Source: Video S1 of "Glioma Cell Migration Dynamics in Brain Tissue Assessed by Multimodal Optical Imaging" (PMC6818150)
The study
The authors plate human U251 glioblastoma cells on 300 µm coronal slices of adult mouse brain, film them by confocal microscopy, and compare their movement with the layout of blood vessels and white matter tracts.

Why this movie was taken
It is an example of how a cell's path is compared with local vessel direction. Left panel: U251 cells expressing GFP-actin (green) and vasculature labelled with isolectin IB4-Alexa Fluor 568 (magenta). Right panel: vessel orientation map computed from the isolectin images; hue codes orientation, brightness codes how vessel-like the signal is, and the tracked cell's trajectory is superimposed (the white asterisk is probably its current position; the paper does not define it). The paper's frames are maximum projections of z-stacks (typically six to eight planes, 10 µm apart), taken every 15 min. The printed clock runs from 0 to 285 min. Scale bar 100 µm. No drug or genetic treatment is compared.

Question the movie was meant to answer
How do the position and path of a glioma cell relate over time to the orientation of nearby blood vessels?

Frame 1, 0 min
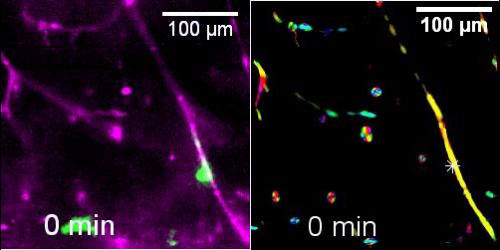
The system is a human glioblastoma cell invading adult mouse brain tissue, where capillaries cross a dense neuropil. Isolectin IB4 binds sugars on endothelial cells and their basement membrane, and also on microglia, so the scattered round spots could be microglia or vessels running through the slice. The slice has no blood flow, so the vessel can act only as a scaffold and a source of local signals. In other work, glioma cells follow the outside of vessels, gripping laminin-rich matrix through integrins; actin polymerisation extends a leading process, and actomyosin contraction then brings the nucleus and cell body forward. The experiment asks whether the cell's path follows the local vessel direction.

At the start, the tracked cell is already associated with a long, nearly straight vessel. Its GFP-actin-rich body, roughly 20 µm across, bulges from one side, while a thin process runs some 40 µm along the vessel, overlapping the isolectin signal. The cell is thus polarised parallel to the vessel, and the orientation map gives this segment one consistent direction. The process probably marks the front, but a trailing tail would look the same in one frame. Overlap in a projection suggests contact without proving it. Another GFP-actin cell lies away from this vessel.

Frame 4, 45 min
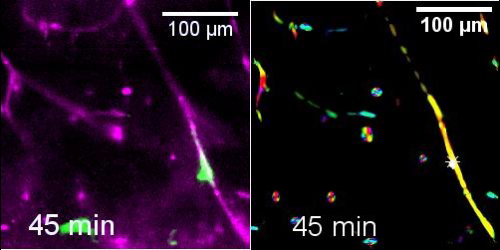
The glioma cell begins to extend along the vessel before its body moves, which supports reading the process as its front. GFP-actin signal overlapping the isolectin-labelled vessel reaches about 8 µm further in that direction by 45 min, although its faint tip is hard to place. The soma first swells further sideways, from about 25 to 30 µm across at 30 min, then draws back; by 45 min it has become a wedge tapering into the process. At the back, a short tail of about 5 µm appears along the vessel at 45 min, so the two ends of the cell may both be testing it. The track marker has advanced only about 5 µm, parallel to the local vessel, and the middle of the soma has not moved.

This is probably the protrusion phase of a stepwise cycle: actin polymerisation pushes the process forward, new adhesions hold it, and actomyosin tension begins to draw the body into line. A shape change without lasting translocation would look similar so far. The vessel itself keeps its position and orientation, so the change belongs to the cell rather than to a shifting scaffold.

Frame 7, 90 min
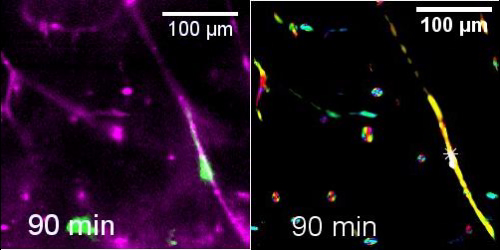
The glioma cell now makes a large extension of its front: its leading process lengthens by about 20 µm along the vessel, more than half of that by 60 min, while the middle of the soma advances no more than about 3 µm. GFP-actin begins to collect near the new tip by 90 min. Actin assembly probably drives this growth along the vessel surface.

At the same time the cell draws its body into line. The sideways bulge seen at 45 min withdraws by 60-75 min, leaving a narrower wedge continuous with the process, and the short rear tail seen at 45 min is gone by 60 min, returning the rear to its starting place. The track marker advances about 11 µm along the local vessel direction, in two short steps with little movement between 60 and 75 min, though tracking error could contribute to that rhythm.

Actomyosin contraction along the flank, with adhesions holding the front, could produce the narrowing, which would also help the nucleus and soma fit the tight perivascular space. Because the rear stays put, the marker reports a forward shift within a stretching cell more than full translocation.

The off-vessel cell withdraws its pointed end and becomes more compact by 90 min, partly behind the clock text. It is motile too, but its shape is not held along a visible vessel.

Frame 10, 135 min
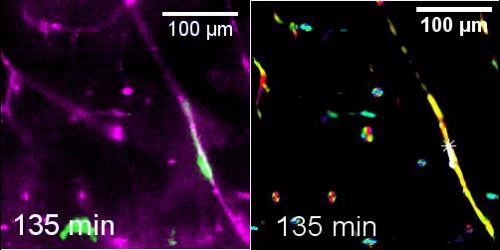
The glioma cell's soma now starts to follow its front. Its middle moves about 7 µm along the vessel, mostly by 120 min, after staying almost still until 90 min, while the leading process adds perhaps 12-15 µm, also mostly by 120 min. The far end of the process becomes broader and richer in GFP-actin, separated from the body by a dimmer stretch. This probably marks an actively assembling, growth-cone-like tip gripping the vessel surface, although actin accumulation alone does not prove adhesion.

The soma slims from a blunt wedge to a spindle, and its rear corner tapers into a short tail whose end stays where it was, as expected if contraction pulls the body forward against rear adhesions that have not released. A bright isolectin spot on the vessel just behind the tail has crept roughly 2 µm toward the cell since the start, while the vessel near the tip has not. This may be an early sign that the held rear is pulling on the wall.

The marker advances about 11 µm, half of it by 105 min. The GFP-actin signal as a whole shifts forward by a similar amount, so the marker follows the cell's mass, including material entering the process.

The off-vessel cell re-extends into an arched shape by 135 min, so it protrudes without an obvious single axis. A small round isolectin-positive body near the tracked cell shifts about 5 µm between 105 and 120 min, in the opposite direction; it could be a microglial cell.

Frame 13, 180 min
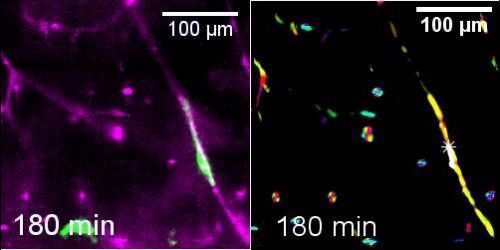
The glioma cell pauses while staying stretched along the vessel. Its track marker barely moves over 45 min, no more than tracking error could explain, and the GFP-actin-rich tip gains at most a few micrometres, so the earlier forward extension has almost stalled. The main change is at the back and comes late: between 165 and 180 min the tail becomes a distinct, GFP-actin-bright stub reaching about 5 µm further along the vessel, away from the front. The soma is now spindle-shaped, with a process at each end.

A rear merely held by adhesions should not travel backward, so the cell probably pushes actin out at its rear too, as it may have done briefly at 45 min; thin cytoplasm becoming visible is an alternative. In other work, U87 glioma cells confined to narrow strips move back and forth, driven by actomyosin (PMC3972233). Vessel contact could likewise fix the axis of movement without fixing its direction.

The isolectin spot behind the tail has crept further, to about 3 µm from its starting place and toward the cell, while the vessel near the leading tip stays still. Pulling by attached rear adhesions would explain this, though a perivascular cell creeping along the vessel would too.

The off-vessel cell, partly hidden by the clock, stays arched, with both arms somewhat shorter by 180 min.

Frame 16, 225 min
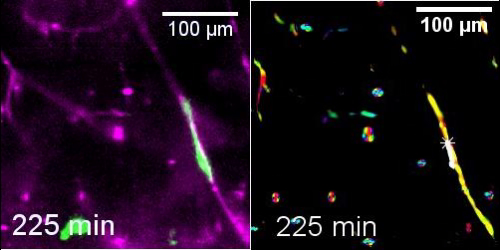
The glioma cell shifts its weight back toward its original front, and the vessel behind it appears to be dragged along. The rear tail seen at 180 min shortens by about 6 µm, mostly by 210 min. As the tail starts to shorten at 195 min, the bright isolectin spot just behind it steps nearly 2 µm toward the cell, and by 225 min it sits about 5-6 µm forward of its starting place. The vessel near the leading tip and bodies far from the cell have not shifted, so this is not slice drift. The thin vessel beyond the spot has dimmed, as stretching would cause, and the orientation map shows a slight bend behind the soma from about 195 min. The rear adhesions are therefore probably still attached and pulling the wall as actomyosin contracts, although a perivascular cell crawling along the vessel could carry the spot.

The soma becomes longer and fuller toward the base of the leading process, and GFP-actin strengthens through the process and near its tip, but that tip gains no ground. The track marker advances only about 5 µm along the vessel, by 210 min, and then holds still. The rear extension thus looks like a brief probe, not an established second front. The unlabelled nucleus cannot be followed.

The off-vessel cell withdraws one arm by 195-210 min and thickens at the other end, with little net movement.

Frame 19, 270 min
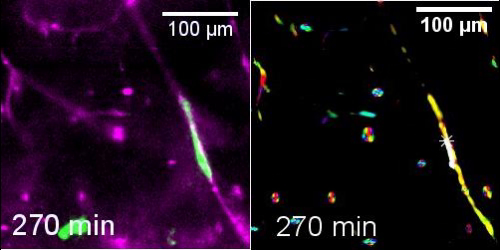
The glioma cell has settled into a hold: it stays stretched over roughly 115 µm of vessel, with neither end gaining lasting ground. Its GFP-actin-rich tip and rear stay in place, and the soma changes only slightly in outline. The track marker advances about 3 µm, close to tracking error. Adhesions at both ends probably balance actomyosin tension, so the cell keeps its alignment without translocating. The rear probe has not returned, but no rear release follows either, so the forward redistribution described at 225 min has not become a completed step.

The marker's net path, about 33 µm and nearly parallel to the vessel, now ends near the midpoint of the whole cell, again suggesting that elongation accounts for much of it.

One isolectin-positive body beside the vessel becomes more compact and shifts about 5 µm by 255 min, while its neighbours stay put. This one is probably a microglial cell, although a focus change could contribute.

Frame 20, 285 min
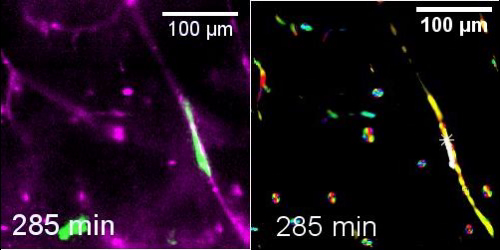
The glioma cell releases part of its rear in the last 15 min while its front holds. The rear point draws in by about 5 µm along the vessel, its largest retreat in one frame interval, and the soma looks slightly blunter there. The GFP-actin-rich tip gains no clear ground and the track marker moves only about 1 µm, within tracking error. This is probably the start of rear adhesion release, but with no later frame to confirm it, it cannot be counted as a completed step. The displaced isolectin spot on the vessel behind the cell does not spring back by more than a fraction of a micrometre, so if the cell was pulling the wall, the pull has not clearly relaxed. The off-vessel cell stays compact.

Over 285 min, the marker's net path is roughly 35 µm, about 7 µm/h, and stays nearly parallel to the vessel. The GFP-actin signal as a whole shifts by a similar distance, the soma by about 20 µm and the rear by about 8-10 µm, so the path combines real advance with elongation and cytoplasm moving into the process. Vessel contact therefore probably constrains the axis of protrusion, while adhesion turnover and contractility set how far the cell advances. One already aligned cell cannot show that the vessel caused this alignment; that needs many cells, including ones meeting vessels at an angle.

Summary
A human glioma cell uses a vessel in a brain slice as a track. Actin assembly probably pushes a process along the vessel, adhesions hold it, and actomyosin draws the body after it; only actin and shape are visible here. At 0 min the cell bulges sideways from the vessel but already has a process along it. The process extends about 8 µm by 45 min, about 20 µm more by 90 min and a further 12-15 µm by 135 min, when its tip is rich in GFP-actin. The body narrows into line by 90 min, and the soma then starts to follow. About 27 µm of the marker's 35 µm path falls before 135 min. Forward extension then almost stalls. A short tail extends backward at 180 min and withdraws by 210-225 min as the soma fills toward the front. In the last interval the rear draws in by about 5 µm.

From first to last frame, the soma advances about 20 µm and the rear 8-10 µm, while GFP-actin as a whole shifts about as far as the marker. Real advance therefore accompanied the stretching. The vessel just behind the cell did not stay still: a bright isolectin spot there moved about 5 µm toward the cell. The off-vessel cell changed shape repeatedly with little net movement.

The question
The tracked cell stays on one vessel throughout, and its path runs within roughly 10° of the local vessel direction. The 0, 90, 180 and 285 min frames show this: the marker advances along a segment whose mapped orientation stays nearly constant, while the leading process and the rear tail both lie along it. The movie thus answers the question clearly for this cell's alignment, but only partly for the general relationship. The cell was aligned from the start, met no clear choice of direction, and moved only about 35 µm, some of it by stretching. Projection cannot prove contact, and one cell cannot show that vessels guide migration.

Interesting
The isolectin spot behind the rear moves toward the cell from about 90 to 225 min, then holds, while the vessel near the leading tip and distant bodies stay within about 1 µm. The cell probably drags its track through rear adhesions. In a companion movie of the study, wall next to another U251 cell shifts about 2 µm. Confidence is moderate, because a crawling perivascular cell could carry the spot. Cutting the rear tail with a laser, or blocking myosin II, should let the wall recoil.

The rear extends backward at 180 min and then shortens; a smaller, equally brief tail appears at 45 min. The vessel may set an axis while leaving polarity reversible. I am moderately confident of the length change, less so of active protrusion. Imaging a membrane marker with a Rac activity reporter every minute would separate protrusion from passive thinning.

The leading tip stalls from about 135 min near a bright isolectin spot, where the vessel dims and a diffuse band diverges. A branch, a perivascular cell or a change in matrix could stop it, but the vessel may simply leave the focal volume. Confidence is low. Finer z-stacks with laminin and pericyte labels, across many tips, would test whether stalls cluster at such sites.

Two small isolectin-positive bodies away from the vessel shift about 5 µm, one at 105-120 min against the cell's direction and one by 255 min. They are probably microglia, which could signal to the glioma cell, though nothing here shows that they do. Confidence is low to moderate. Slices from CX3CR1-GFP mice, with glioma cells in another colour, and microglial depletion would test identity and influence.

